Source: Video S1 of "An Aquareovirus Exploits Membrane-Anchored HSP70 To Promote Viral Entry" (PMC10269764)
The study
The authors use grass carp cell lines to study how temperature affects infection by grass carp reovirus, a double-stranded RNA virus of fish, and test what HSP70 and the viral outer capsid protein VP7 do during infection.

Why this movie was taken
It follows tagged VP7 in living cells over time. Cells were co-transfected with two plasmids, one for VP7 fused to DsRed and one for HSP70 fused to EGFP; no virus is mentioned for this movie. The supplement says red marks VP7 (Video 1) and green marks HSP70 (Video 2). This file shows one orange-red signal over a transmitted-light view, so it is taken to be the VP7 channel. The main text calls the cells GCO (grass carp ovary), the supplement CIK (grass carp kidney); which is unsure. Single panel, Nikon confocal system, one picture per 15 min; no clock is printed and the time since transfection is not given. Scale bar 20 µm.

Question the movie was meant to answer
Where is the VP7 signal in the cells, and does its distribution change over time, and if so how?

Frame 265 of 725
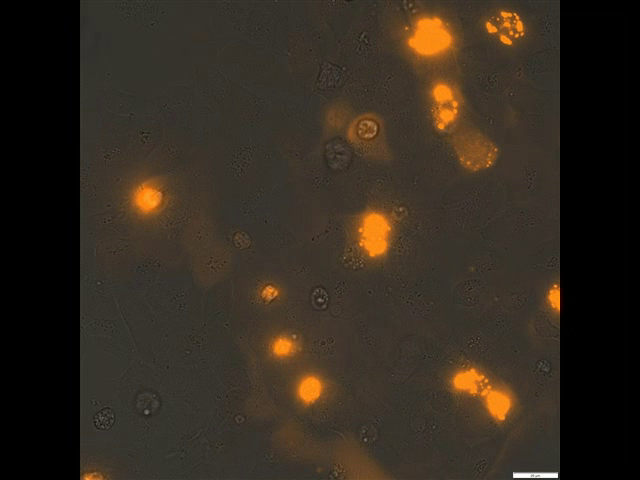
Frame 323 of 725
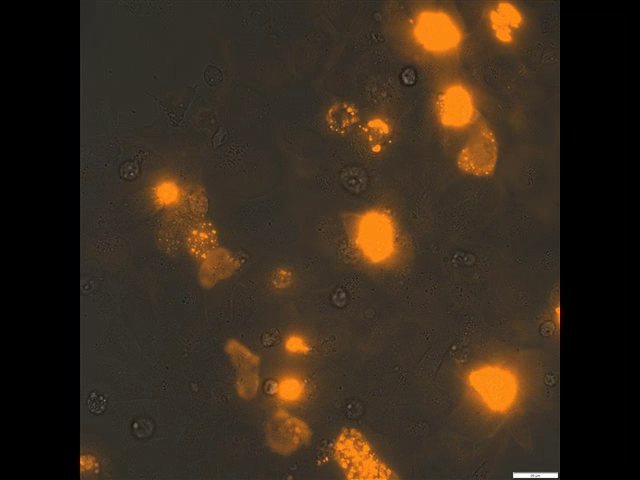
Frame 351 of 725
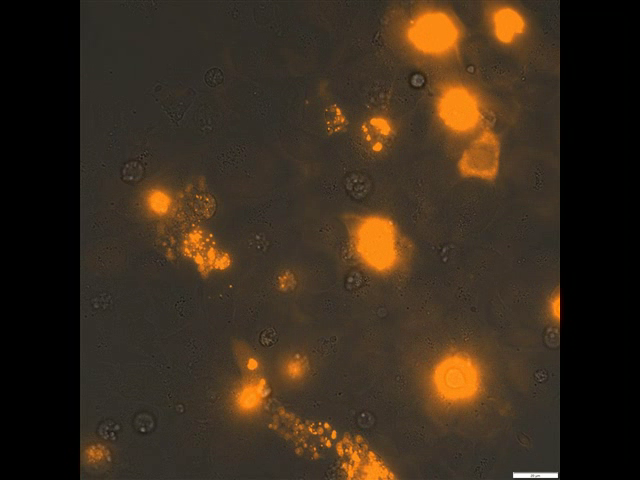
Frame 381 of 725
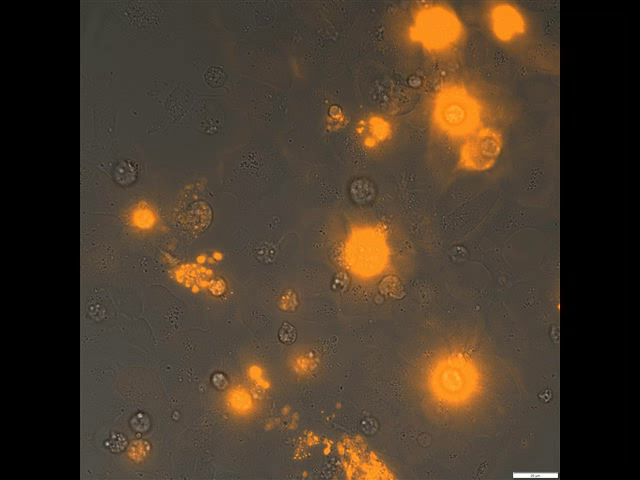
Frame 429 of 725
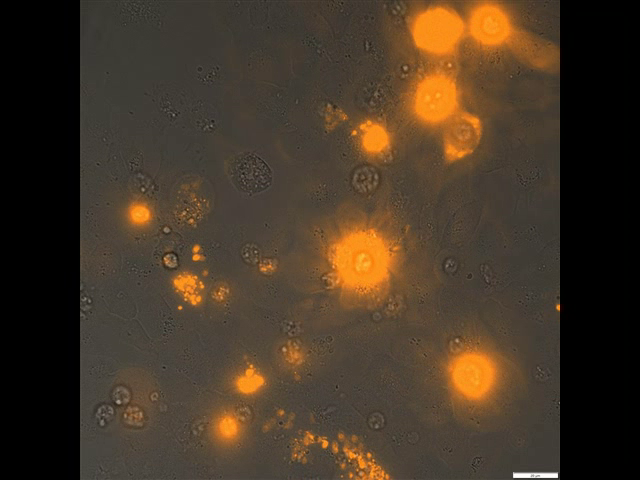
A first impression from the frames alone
A cell nucleates VP7 bodies but never converts: arrest, possibly partial reversal. Small marginal bodies are clear at 265-323, lose contrast by 350-371 while the diffuse signal stays strong or brightens, and are seen as marginal points again near 391. The cell is still mainly diffuse, without a bright mass, at 721. That is roughly 90 pictures after its first bodies, against a few pictures from onset to conversion in most cells. Stalled growth is well supported. Dissolution is not, since focus and overlap with the bright neighbour could hide bodies. If real, this cell may contain what holds VP7 soluble, for example chaperone capacity.

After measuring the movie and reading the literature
One HSP70-EGFP-poor cell loses its early VP7 spots
In one transfected fish cell, small spots of a tagged virus coat protein appeared, faded from view instead of merging into one lump, and came back weakly; this cell never built up visible tagged HSP70, but a small change of focus or cell height could also explain the fading.

The deciding test, a z-stack, is missing, and the one substitute I could run, blurring the picture, came out against a firm claim of dissolution. Everything below rests on one cell.

Most cells here go from diffuse VP7-DsRed to small bodies to a bright mass. One cell beside the upper mass is even until frame 245, gains marginal bodies at 255-265 and carries its most, 15 strong ones, at 303-307. They fade: 7 at 323, 4 at 335, none at 351-357. Weak points return at 373-455, by eye. No mass is seen up to 721, but the cell overlaps its bright neighbour at about 487-515 and its identity afterwards is not certain.

The fading is not only a brighter background: peaks fall from the display ceiling to 141, below it. It is not whole-field focus: bodies in nearby cells stay strong in the same pictures. Local focus remains open. Blurring the peak picture by 1-1.4 pixels removes the bodies equally well, and the edge-sharpness test cannot tell the two apart, because marginal bodies themselves sharpen the edge and the measure scatters widely. The nucleus becomes a crisp disc as the bodies go, and the nuclear core does not brighten faster during the loss, although the rim brightens. I put true dissolution at about 35%.

The second movie is the HSP70-EGFP channel of the same field, picture for picture. The target never exceeds 8 units of green, whereas 9 of 9 fixed boxes on mass-forming cells reach 184-223. The guess that chaperone capacity keeps VP7 soluble therefore gains no support from tagged HSP70; endogenous HSP70 is unseen. The reverse, that missing HSP70 causes arrest, is a correlation in one cell: two other cells began equally low and converted, and green may simply be recruited by growing masses. Cause is untested.

The contrast in speed was overstated. Three converting cells took roughly 20-30 pictures by eye, and a fourth about 28. At least one other cell stays granular without a clear mass. Hours are unsafe, because Fig 5D labels do not fit one picture per 15 min.

The paper reports one-way fusion into bigger condensates, and Fig 5D omits this cell. The nearest known result that I opened is huntingtin inclusions in yeast, which shrink and regrow with the soluble pool; there the pool falls, here it rises. What is left as new is small: an apparent fading of early VP7 bodies in one cell lacking visible HSP70-EGFP.

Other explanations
1. Bodies persist but move out of the focal plane or under thicker cytoplasm (about 50%). For: blur simulation, crisp nucleus, return of bodies, no core acceleration. Against: whole-field focus steady; edge test undecided.
2. Contrast loss only, by a brighter diffuse pool and clipping (about 10% as whole cause). For: core and rim brighten. Against: peaks drop 164 to 141, below the clip.
3. Lack of tagged HSP70 causes the arrest (about 20%). For: 9 of 9 mass-forming boxes become strongly green, the target does not. Against: 2 cells with equally low green at onset converted; green may be recruited by masses; 1 arrested cell.
4. High endogenous chaperone capacity (about 15%): untestable here.
5. Sick or dying cell, or target lost beside its neighbour after f487 (about 30%, late part only). Other cells also stay granular without a clear mass, for example the faint rounded cell at f329-429, so failure to convert is probably not unique.
6. DsRed tetramer aggregation may underlie the bodies generally; the empty-vector control in Fig 5D looks diffuse.

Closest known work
Nearest opened: PMC8368079 (passages). Mutant huntingtin inclusions in yeast form above a threshold concentration, not in every cell above it, and shrink and regrow as the soluble pool is lowered and restored. Same: bodies shrink and return, and some cells do not convert. Differs: protein and organism; there the pool falls, here it rises.
PMC10269764 (source, opened passages): same movie, one-way aggregation and fusion.
PMC9148132 (opened passages): VP5/VP7 mass spectrometry; no live imaging of VP7 in the passages read.
Abstracts only, not opened: PMC8561643 (rotavirus condensates dissolved by hexanediol), PMC10067754 and PMC11479587 (HSP70 disaggregation), PMC5342341 (DsRed aggregation).
Left as new: an apparent fading of early VP7 bodies while the VP7 signal rises, in 1 cell lacking visible HSP70-EGFP.

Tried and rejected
Clipping as whole cause: rejected. Whole-field focus drift: rejected. Local defocus: not rejected; blur matches, and the edge test I first read as partly against it proved too noisy and tied to the bodies themselves. Falling expression: rejected, diffuse signal rises. High HSP70-EGFP in the target: rejected. Low HSP70-EGFP at onset as predictor of arrest: rejected, 2 low cells converted. Automatic tracking after k74: failed. Lower-left cell as second reversal: rejected, mass by f717.

